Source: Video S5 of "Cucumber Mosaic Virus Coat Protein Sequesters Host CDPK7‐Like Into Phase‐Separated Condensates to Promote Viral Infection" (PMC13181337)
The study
The authors look for Nicotiana benthamiana proteins that bind the CMV coat protein (CP), including the calcium-dependent kinase CDPK7-like, and examine the physical nature of the fluorescent condensate-like structures seen when the two are co-expressed in leaves.

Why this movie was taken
It is one of several tests of the material properties of these structures. Leaves transiently co-expressed cYFP-CMV CP and nYFP-CDPK7-like for 60 h after agroinfiltration, then were treated with 10% 1,6-hexanediol, a chemical used to probe liquid-like assemblies. Green is YFP reconstituted when the two halves come together (bimolecular fluorescence complementation), so it reports the paired proteins, not either one alone. Single-panel confocal time-lapse; no untreated control is shown. Scale bar 50 µm. The printed clock runs from 0 to about 2 min 10 s, although the paper describes a 7 min observation window; when hexanediol was added relative to the first frame is not stated.

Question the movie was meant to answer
Do the number, size or brightness of the green structures change over time in 1,6-hexanediol, and do all of them behave alike?

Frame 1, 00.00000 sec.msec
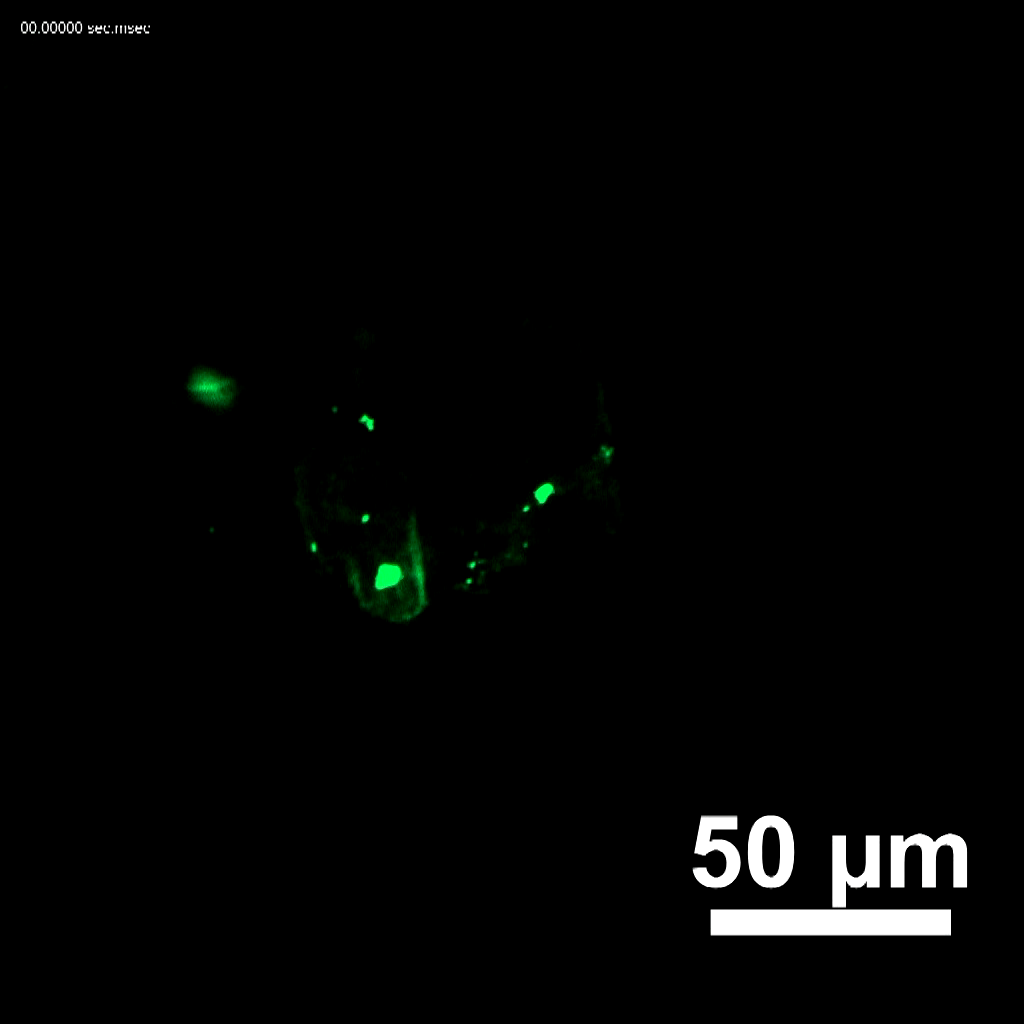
Leaf epidermal cells are making two proteins that pair: the CMV coat protein, an RNA-binding protein that builds the virus shell, and CDPK7-like, a kinase that, like its relatives, probably responds to calcium. YFP forms only where the two come together, so the signal maps the pairs and not the unpaired pools. In other systems, multivalent protein and RNA contacts concentrate such partners into condensates; 1,6-hexanediol weakens mainly hydrophobic contacts, so liquid-like assemblies tend to dissolve while gel-like or solid ones resist. Split YFP, once rejoined, is essentially irreversible, which could itself stabilise an assembly.

At the first frame the pairs are already strongly concentrated. One angular body about 5 µm across sits within a rounded cell lobe, a second of about 4 µm lies along a neighbouring stretch of cell edge, and roughly ten smaller puncta or clusters are scattered around them. A weaker pool outlines the lobe, consistent with thin cytoplasm pressed against the wall by the vacuole, or with plasma membrane. The non-round shapes hint at stiff or clustered material, but shape alone cannot settle it. The largest bodies look saturated, so modest dimming there could be hidden. Hexanediol may already have been acting, so this is not a certain untreated baseline.

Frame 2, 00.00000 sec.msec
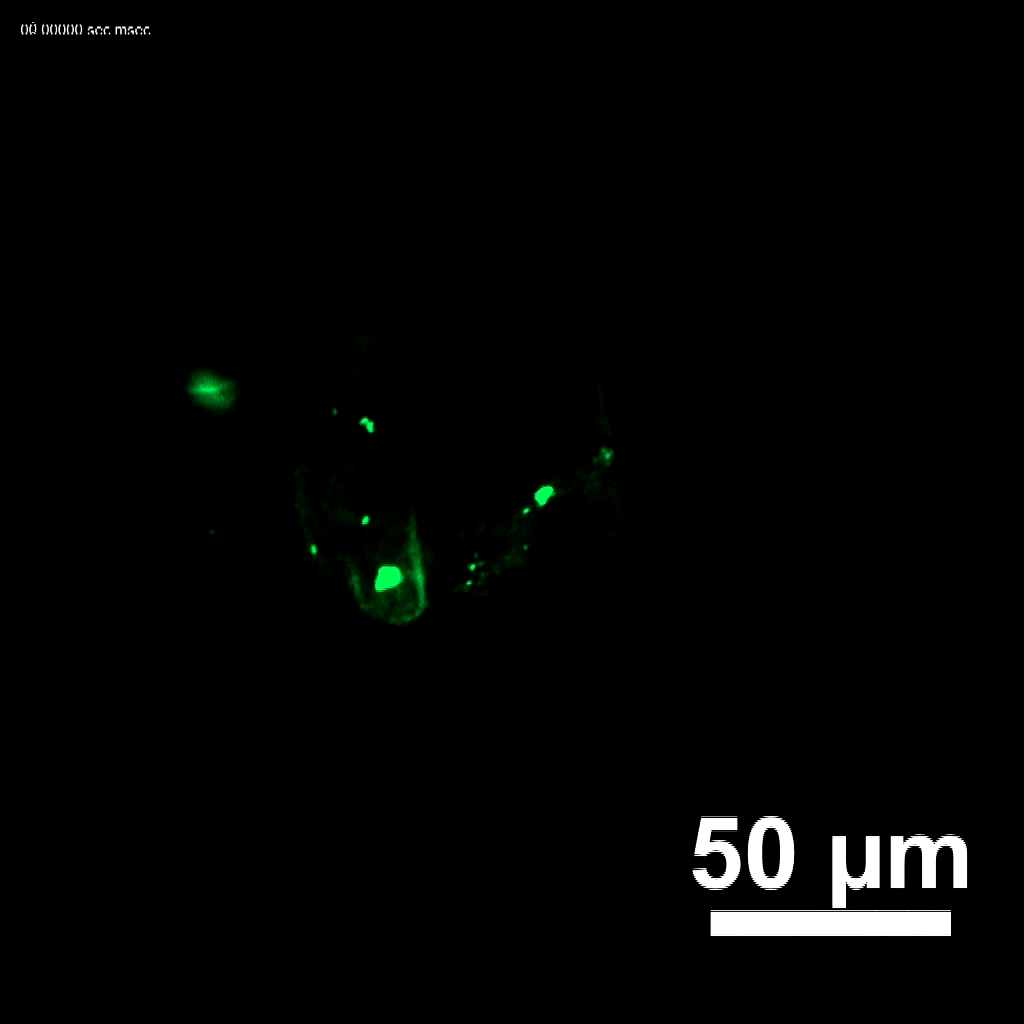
The coat protein–kinase pairs have not visibly redistributed. The clock still reads zero, so this is effectively the same moment and says nothing yet about whether the assemblies resist hexanediol. Both large bodies, the small puncta along the cell edge and the weaker peripheral pool keep their places and relative brightness. The slightly ragged outline of the large bodies is not material fraying or dissolving, because the printed scale bar label shows the same comb-like edges and the same tiny shift.

One structure should be kept apart when judging the response: the soft-edged oval, about 9 µm long with a brighter midline, lying away from the lobe. It could be a large assembly out of focus, or possibly wall or guard-cell autofluorescence; without a marker or an unlabelled control, it should not be counted as a condensate. The sharp puncta and the dim peripheral pool, which are less saturated, will be the more sensitive readouts of any loss.

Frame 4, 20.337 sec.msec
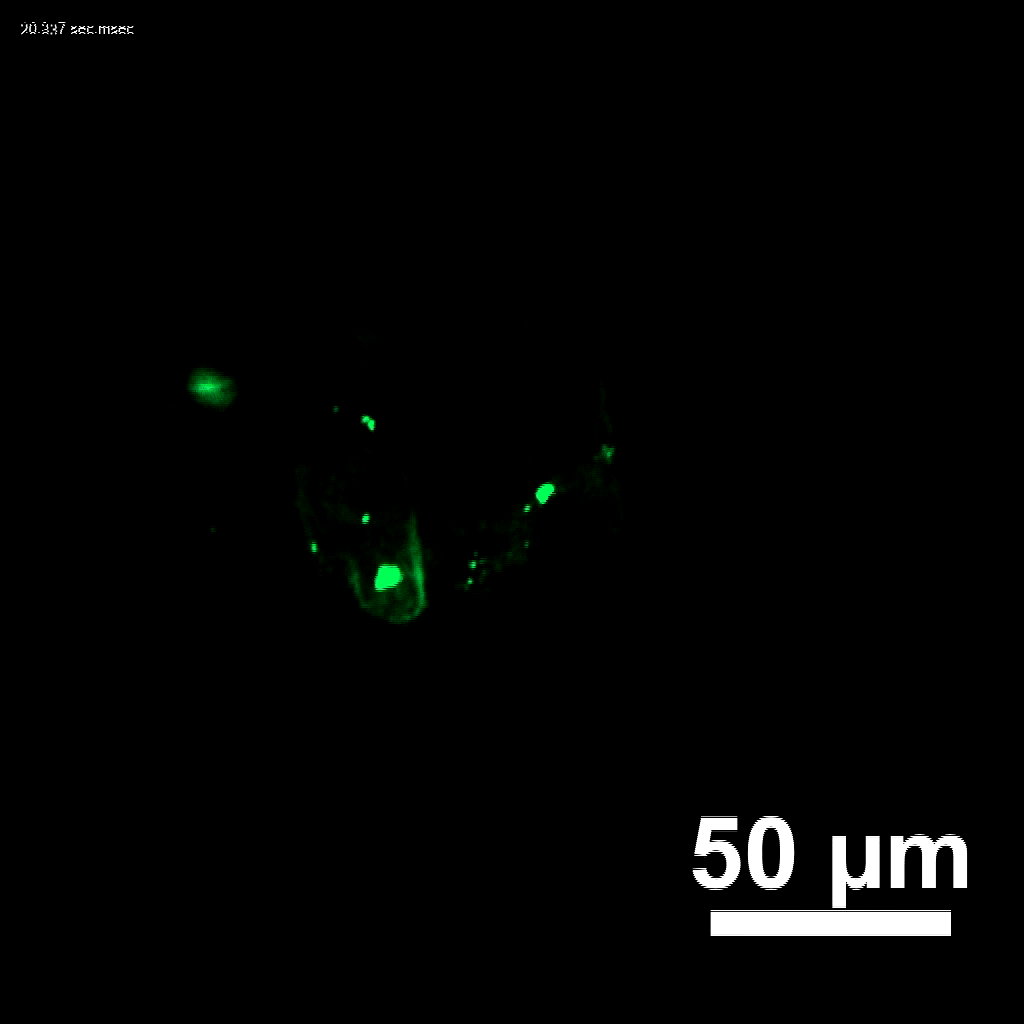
The coat protein–kinase assemblies hold together through the first 20 s on the clock. Both large bodies keep their size and angular outline, and every distinct small punctum can still be found, with none rounding up, fusing or splitting. A liquid fully exposed to hexanediol would often begin to dissolve within seconds to minutes, so this leans toward resistance, but the drug may not yet have crossed the cuticle and wall.

The weaker signals fade: the faintest puncta, the loose cluster at the far end of the cell edge and the haze around it lose roughly a fifth, and the lobe's bright flank about 8%. The unassigned oval dims around its rim while its midline holds. Bleaching or a small focus change explains such a shared, mild loss at least as well as selective release of pairs.

The puncta also keep their spacing. In companion movies of leaves with no stated hexanediol, by contrast, about half or more of the small puncta move over a micrometre in 10 s. Here they are probably tethered, or streaming has slowed, perhaps because hexanediol can disturb the cytoskeleton, as it does in yeast (PMC10376917).

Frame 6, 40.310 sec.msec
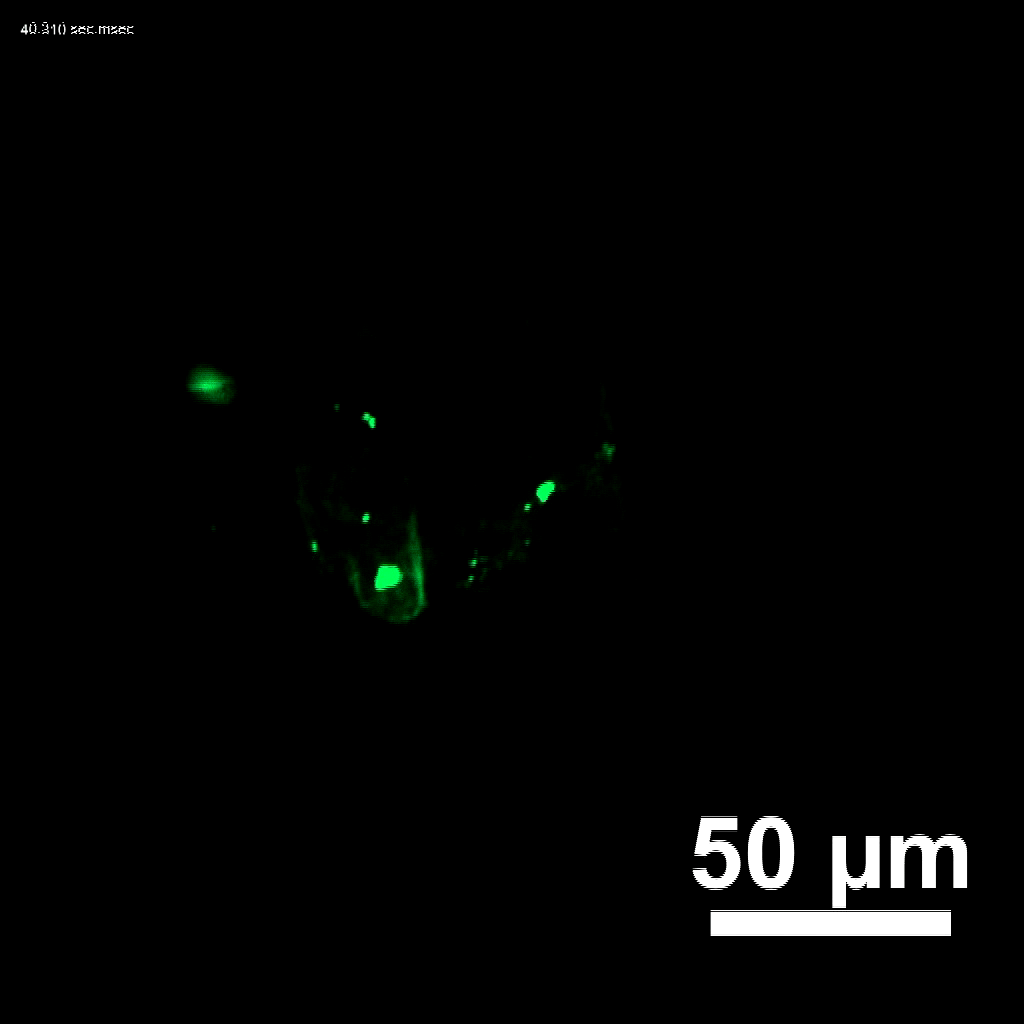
The coat protein–kinase assemblies still resist wholesale dissolution at 40 s, but the weakest ones along the cell edge keep losing signal. Both large bodies keep their angles and have lost at most about 4% of their outlined area, and the brighter isolated puncta persist. In contrast, the tiny spots beside the clustered puncta and the loose cluster at the far end dim gradually, with no sign of fusion or a burst of released signal.

Smaller assemblies might lose pairs sooner because they have more surface for their volume, but they also leave the focal plane more easily. Focus is a real concern: since the start, the edge puncta and the oval have shifted together by about half a micrometre while the lobe barely moves, suggesting slight tissue deformation or tilt rather than transport of individual bodies. The lobe's peripheral pool has also lost 15–20% since the start, so a shared cause such as bleaching stays open. It cannot be the whole story if it acts evenly, because the small punctum beside the second large body has hardly dimmed while the far cluster has lost about a third.

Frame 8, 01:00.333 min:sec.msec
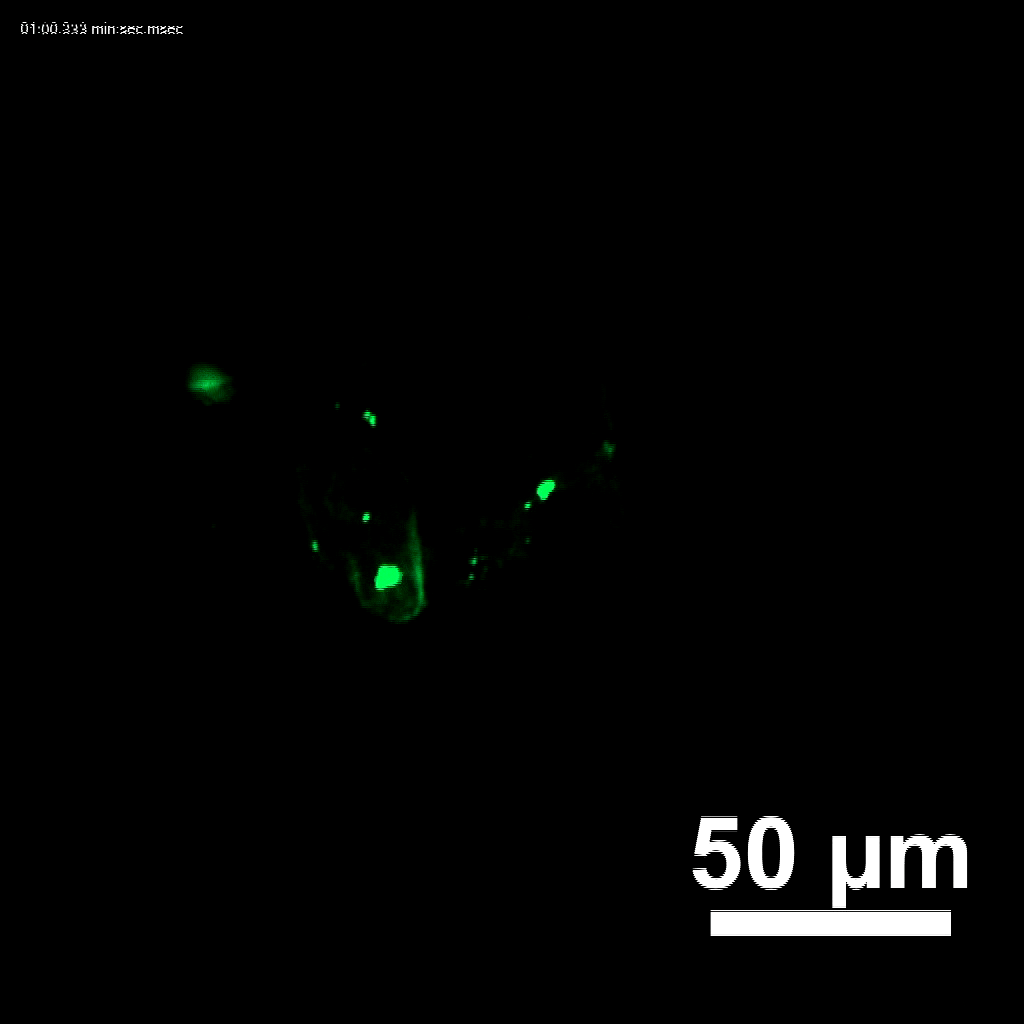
The coat protein–kinase assemblies are losing signal unevenly, and the loss is now faster than in the previous 20 s, though nothing collapses. At one minute all the distinct puncta are still there. Both large bodies keep their angles but draw in slightly and about equally, each having lost 8–10% of its outlined area since the start. The paired punctum above the lobe has thinned, and the loose cluster at the far end is down to about half, with no brightening of the cytoplasm around it that would show released pairs. Rejoined YFP should keep glowing after an assembly falls apart, though dilution could hide a small release.

The oval's midline now fades clearly and the lobe's peripheral pool weakens further, so bleaching or focus must contribute or the drug must be acting on every pool at once. The edge puncta and oval creep together by another fraction of a micrometre while the lobe stays put, which again suggests tissue tilt. The apparent resistance of the large bodies may be real, from gel-like or solid material, but saturation could conceal much of a similar loss there.

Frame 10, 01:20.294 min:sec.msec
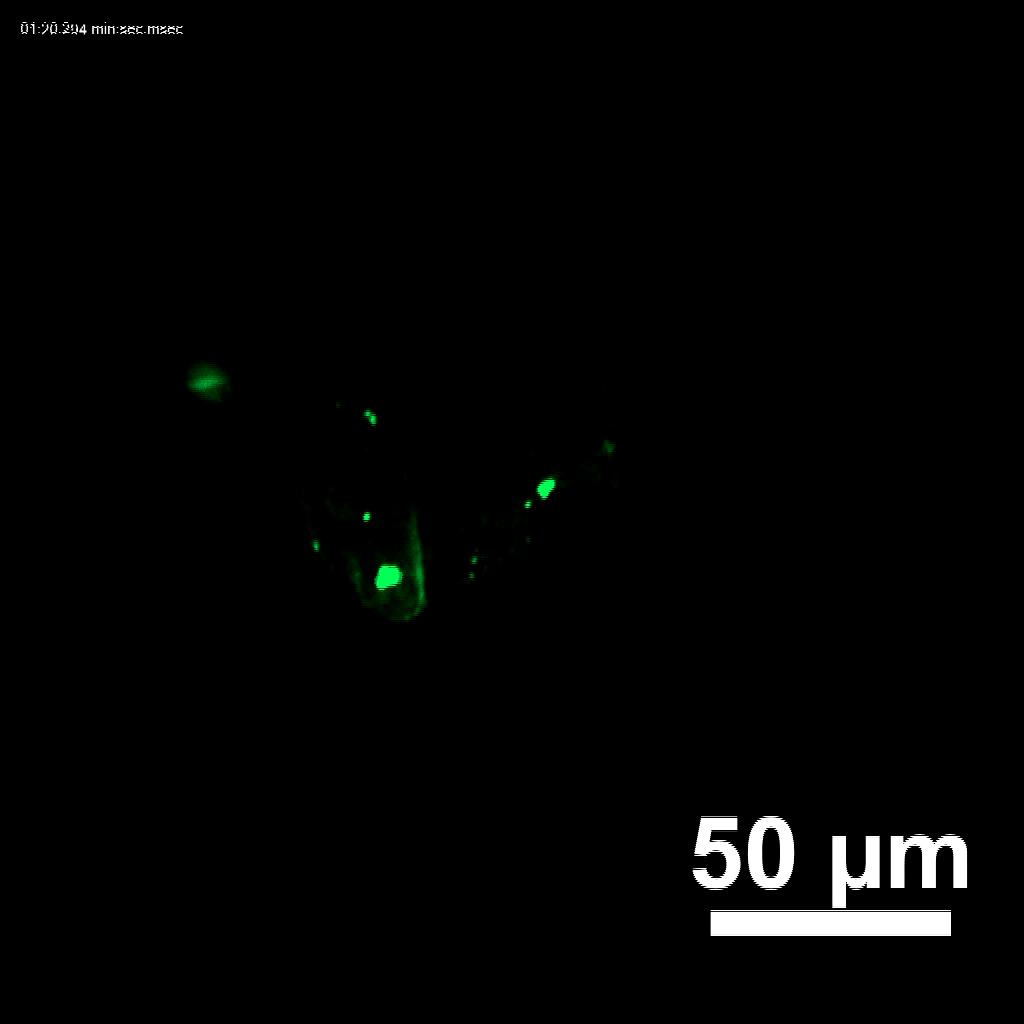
The coat protein–kinase assemblies still persist at 80 s, while the signal fades almost everywhere and at a growing proportional rate. The two large bodies keep their angular form but have each lost about 14% of their outlined area since the start, and each distinct punctum stays in place without fusing or splitting. The paired punctum above the lobe and the clustered puncta along the edge thin further, and the far cluster dims again.

The lobe's peripheral pool also weakens, although the lobe itself hardly moves, and the oval dims in parallel. Pairs escaping from the puncta should add to the cytoplasmic pool, but that pool is losing signal too. Bleaching probably contributes, yet even bleaching would take about the same share from every object: the punctum beside the second large body keeps about 80% of its signal, while one on the cell edge on the other side of the lobe, which began about as bright, keeps about 55%. Local focus loss or uneven drug entry could add this difference. Hexanediol could also make membranes leaky or acidify the cytoplasm, which quenches YFP, although in yeast 5% for ten minutes left cytosolic pH unchanged (PMC10376917).

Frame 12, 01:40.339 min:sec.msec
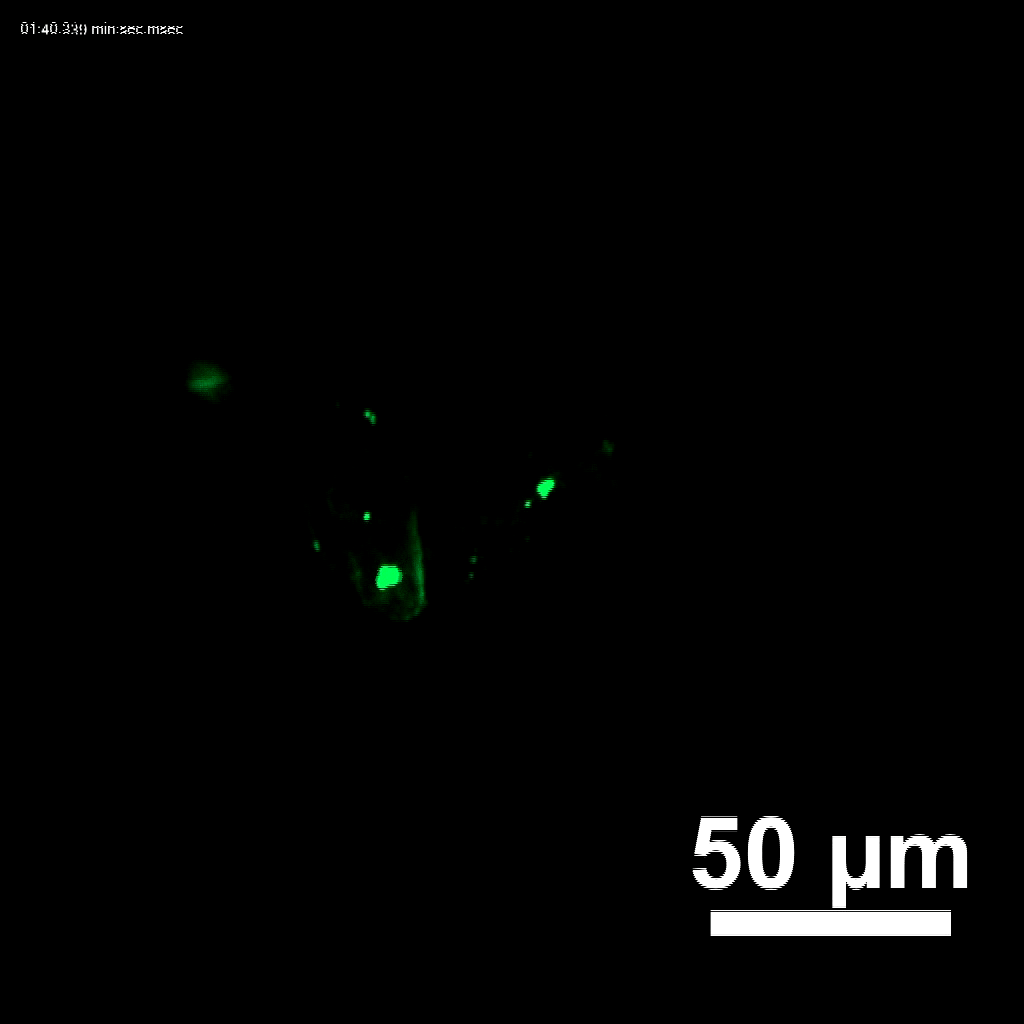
The coat protein–kinase assemblies still show no sudden collapse at 100 s, but the widespread loss of signal continues and takes a growing share of what remains. The two large bodies keep their angular form while each has lost about 18% of its outlined area since the start. The paired punctum above the lobe loses about 30% within these 20 s, compared with about 5% between 20 and 40 s. The faintest speck between the edge puncta and the second large body has almost sunk into the background. Counting it as a dissolved assembly would be unsafe, because even uniform fading takes the dimmest objects below detection first.

The compact punctum just above the lobe body keeps about 70% of its signal, whereas the larger paired punctum, which began just as bright at its peak, keeps about 40%. Neither small size nor low starting brightness therefore predicts loss reliably. The peripheral pool and the unassigned oval fade over the same interval. Bleaching at steady illumination would take a constant share, so this quickening points to something added, such as hexanediol entering the cells, YFP quenching or focus drift. Without an untreated control at the same settings these cannot be separated.

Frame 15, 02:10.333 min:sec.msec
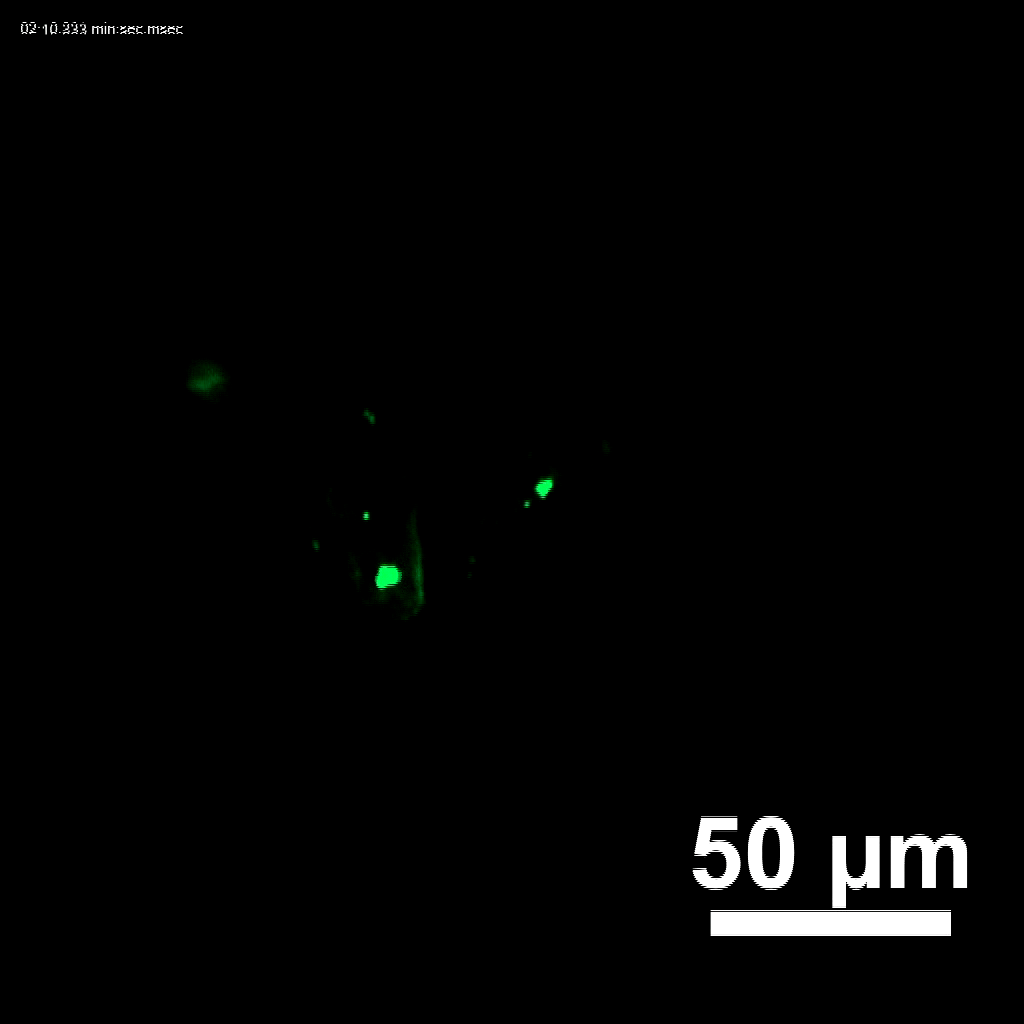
Coat protein–kinase assemblies of all sizes have now lost signal, but to very different degrees: the large bodies persist, two compact puncta are fading and the weak puncta approach disappearance. By 2 min 10 s both large bodies keep a recognisable form, but each has lost nearly a quarter of its outlined area, shrinking from about 5.6 to 4.9 µm and from 3.8 to 3.3 µm across. The paired punctum above the lobe keeps about a fifth of its signal, and the clustered edge puncta and the far cluster are almost at background, with no fusion or burst of released pairs. The compact punctum above the lobe body and the one beside the second large body have each fallen to about half.

This could reflect denser or more cross-linked large bodies beside smaller assemblies more open to hexanediol. Yet the peripheral pool and the unassigned oval decline together with the puncta, so bleaching, focus drift or quenching of YFP could contribute, and saturation still masks how much the large bodies have dimmed inside. Up to this point there is no rapid, wholesale dissolution; the fading does not prove that the puncta dissolved, and the shrinking outlines show that the large bodies are not unchanged.

